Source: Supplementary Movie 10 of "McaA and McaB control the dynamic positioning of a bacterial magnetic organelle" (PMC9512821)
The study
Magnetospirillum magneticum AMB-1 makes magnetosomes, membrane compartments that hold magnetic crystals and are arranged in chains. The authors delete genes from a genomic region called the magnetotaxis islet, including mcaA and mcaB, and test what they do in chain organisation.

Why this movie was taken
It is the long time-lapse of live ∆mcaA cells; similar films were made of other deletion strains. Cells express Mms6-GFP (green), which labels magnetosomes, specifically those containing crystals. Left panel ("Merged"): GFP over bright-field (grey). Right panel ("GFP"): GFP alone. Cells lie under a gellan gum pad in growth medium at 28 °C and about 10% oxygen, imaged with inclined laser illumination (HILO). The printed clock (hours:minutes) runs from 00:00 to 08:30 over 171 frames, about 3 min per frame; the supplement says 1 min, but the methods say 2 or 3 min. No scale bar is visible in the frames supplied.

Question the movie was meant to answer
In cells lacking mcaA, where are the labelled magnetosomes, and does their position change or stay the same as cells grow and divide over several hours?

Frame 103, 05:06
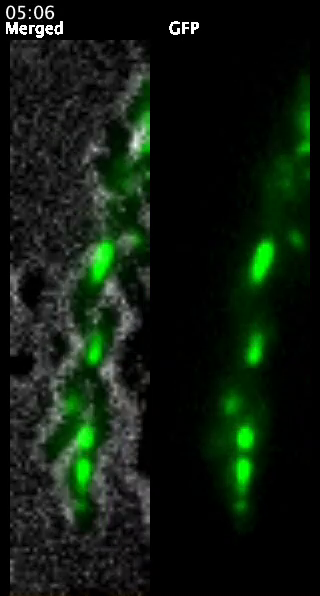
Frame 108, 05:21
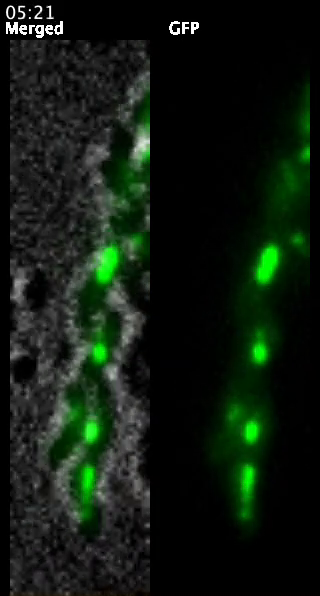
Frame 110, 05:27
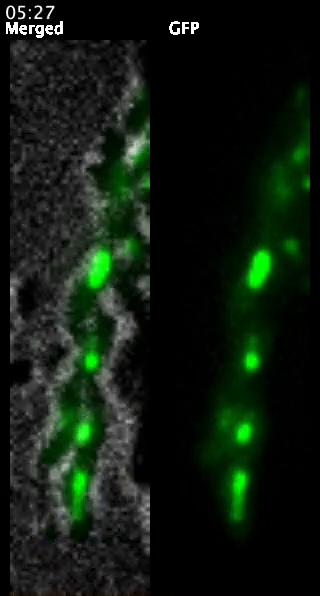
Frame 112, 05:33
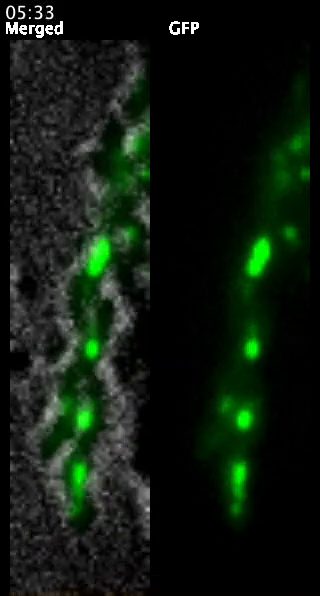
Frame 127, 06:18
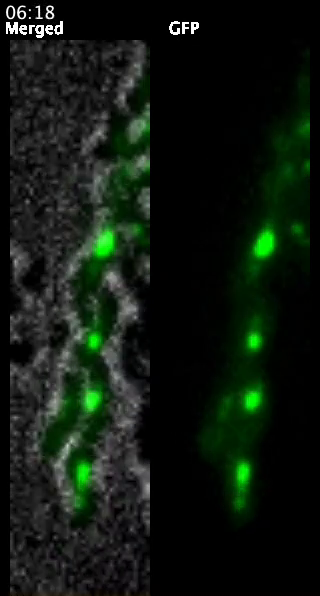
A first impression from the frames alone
The lower halves separate fast and then slowly, unlike simple envelope growth. Seen: measured by eye, the spacing of the halves increases by well over half between 05:03 and 05:33, then only by about as much again over the next three hours, with pauses. During the fast phase the tip barely advances, and the upper half moves toward the middle group. The tip and the tipward half advance together mainly later. Established: material carried only by steady or exponential growth between the halves should not separate fastest at the start. Inference: there may be two regimes, an early active or elastic separation inside the cell (MamK-driven movement, or recoil of a broken chain) followed by passive carriage by growth. This would reconcile the notes' competing explanations.

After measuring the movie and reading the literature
Split magnetosome halves part fast, then slow
After the lower cluster of magnetosomes splits in cells lacking mcaA, the halves move apart quickly for just under an hour and then slowly, which matches the recentring of daughter chains that the source paper already describes and plots from this same event.

The decisive tests of mechanism cannot be run here: there is no MamK label or mutant, no envelope mark, no isolated ∆mcaA cell, and bright-field does not resolve the new poles.

What is seen: in the one event named, the halves of the lower magnetosome cluster part quickly and then slowly. Spacing is 31 px at 05:03, 55 px at 05:33, 67 px at 05:51 and 88 px at the end. Separation runs at 44, then 17, then 2 px/h. In the fast phase the tip advances under 3 px/h while the upper half moves toward the middle group; later the tip and tipward half advance together. Stage jumps and saturation do not create this.

How general: 3 of 4 measured splits decelerate: two of three in this film (lower, top) and one ∆MIS event. The middle split is nearly linear, with a 13 px step in 6 min, and goes against a uniform rule. Movie 7 is the same event as this film, and Movies 6 and 9 are one event, so there is one independent repeat. WT Movie 5 shows no split; ∆mcaB Movie 11, tracked noisily, shows no sustained fast separation.

Does it need two regimes? Evidence is divided. For the lower split one saturating curve (about 55 min) beats both growth curves and a sharp break. The top split and the ∆MIS event prefer a fast term plus a steady one. Steady growth alone is a poor account of the lower split; elastic recoil is unlikely given its slow time course, though the step in the middle split is unexplained. Sliding neighbours may contribute.

The source paper already has the finding. Its text says magnetosomes in ∆mcaA and ∆MIS stay at midcell until division, then move to the daughter centres within about 1 h at about 20 nm/min, and stay there. Fig. 8c plots this very event, with time zero at cell division. By that timing the halves belong to two daughters, rather than being a chain broken inside one cell. Fig. 9 adds a model but no kinetics. The nearest other paper reports the same rise and decay of speed in MSR-1, with a MamK ATPase mutant keeping only the low baseline; WT AMB-1 is static.

So the observation is real and ordinary: daughter chains recentring, with slow carriage afterwards. MamK as the motor is likely but inferred. What remains new is a tip-referenced measurement and unequal halves in a single crowded event, which sliding could produce.

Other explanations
1) Envelope growth alone: about 3% for the lower split; linear and exponential fits fail and the tip moves 2.7 px/h against 44 px/h separation. No envelope mark exists, so local growth at the septum is argued against, not excluded. For the middle split a linear time course is not excluded. 2) Elastic recoil: about 5%; the lower split has no snap (30.7, 32.5, 31.9, 37.8, 41.7 px) and a time constant near 55 min is too slow for submicron recoil (inference). Against me: the middle split steps from 34 to 47 px in 2 frames (92-94), about 6 min, which could be a small recoil or cell slippage. 3) Sliding or pushing by the neighbour lying alongside from about frame 86: 10-15% as a contributor; not excluded, since no isolated ∆mcaA cell was available. 4) Registration, saturation or stage-jump artefact: under 2%; pair distances are immune and the authors' separately cropped copy (Movie 7, same raw event) gives the same curve, which tests processing but not biology.

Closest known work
PMC9512821 (source, opened): the same event, described as fast migration then stable; lacks fits and tip tracking. PMC5059902 (Toro-Nahuelpan 2016, passages opened), nearest other paper: MSR-1 daughter chains move pole-to-midcell at 18.4 nm/min in 61 min; displacement plateaus near 90 min; velocity peaks at 17.6 and falls to about 8 nm/min, the level of MamK D161A. Same time course and same active-versus-residual contrast; different species and genotype. PMC5550748 (Taoka 2017, passages opened): WT AMB-1 magnetosomes static through the cell cycle. PMC13170167 (2026, passages opened): McaA/McaB alter MamK dynamics; no such time-lapse in passages read. Left as new: only tip-referenced numbers and unequal halves in one event.

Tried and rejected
First registration hit its search limits after about frame 140, redone wider. Neighbour-spot tracking before frame 98 locked onto the bright group, replaced by local peaks. Jitter correlation did not settle whether Movie 7 is the same cell; spacing curves did. Upper pole of the lower cell in bright-field too noisy. No micrometre scale given, so speeds stay in display px and the paper's 20 nm/min was not independently checked. My first draft said one decelerating curve suffices generally; a check showed that holds for the lower split only. It also offered Movie 7 as an 'independent crop'; it is the same raw event.

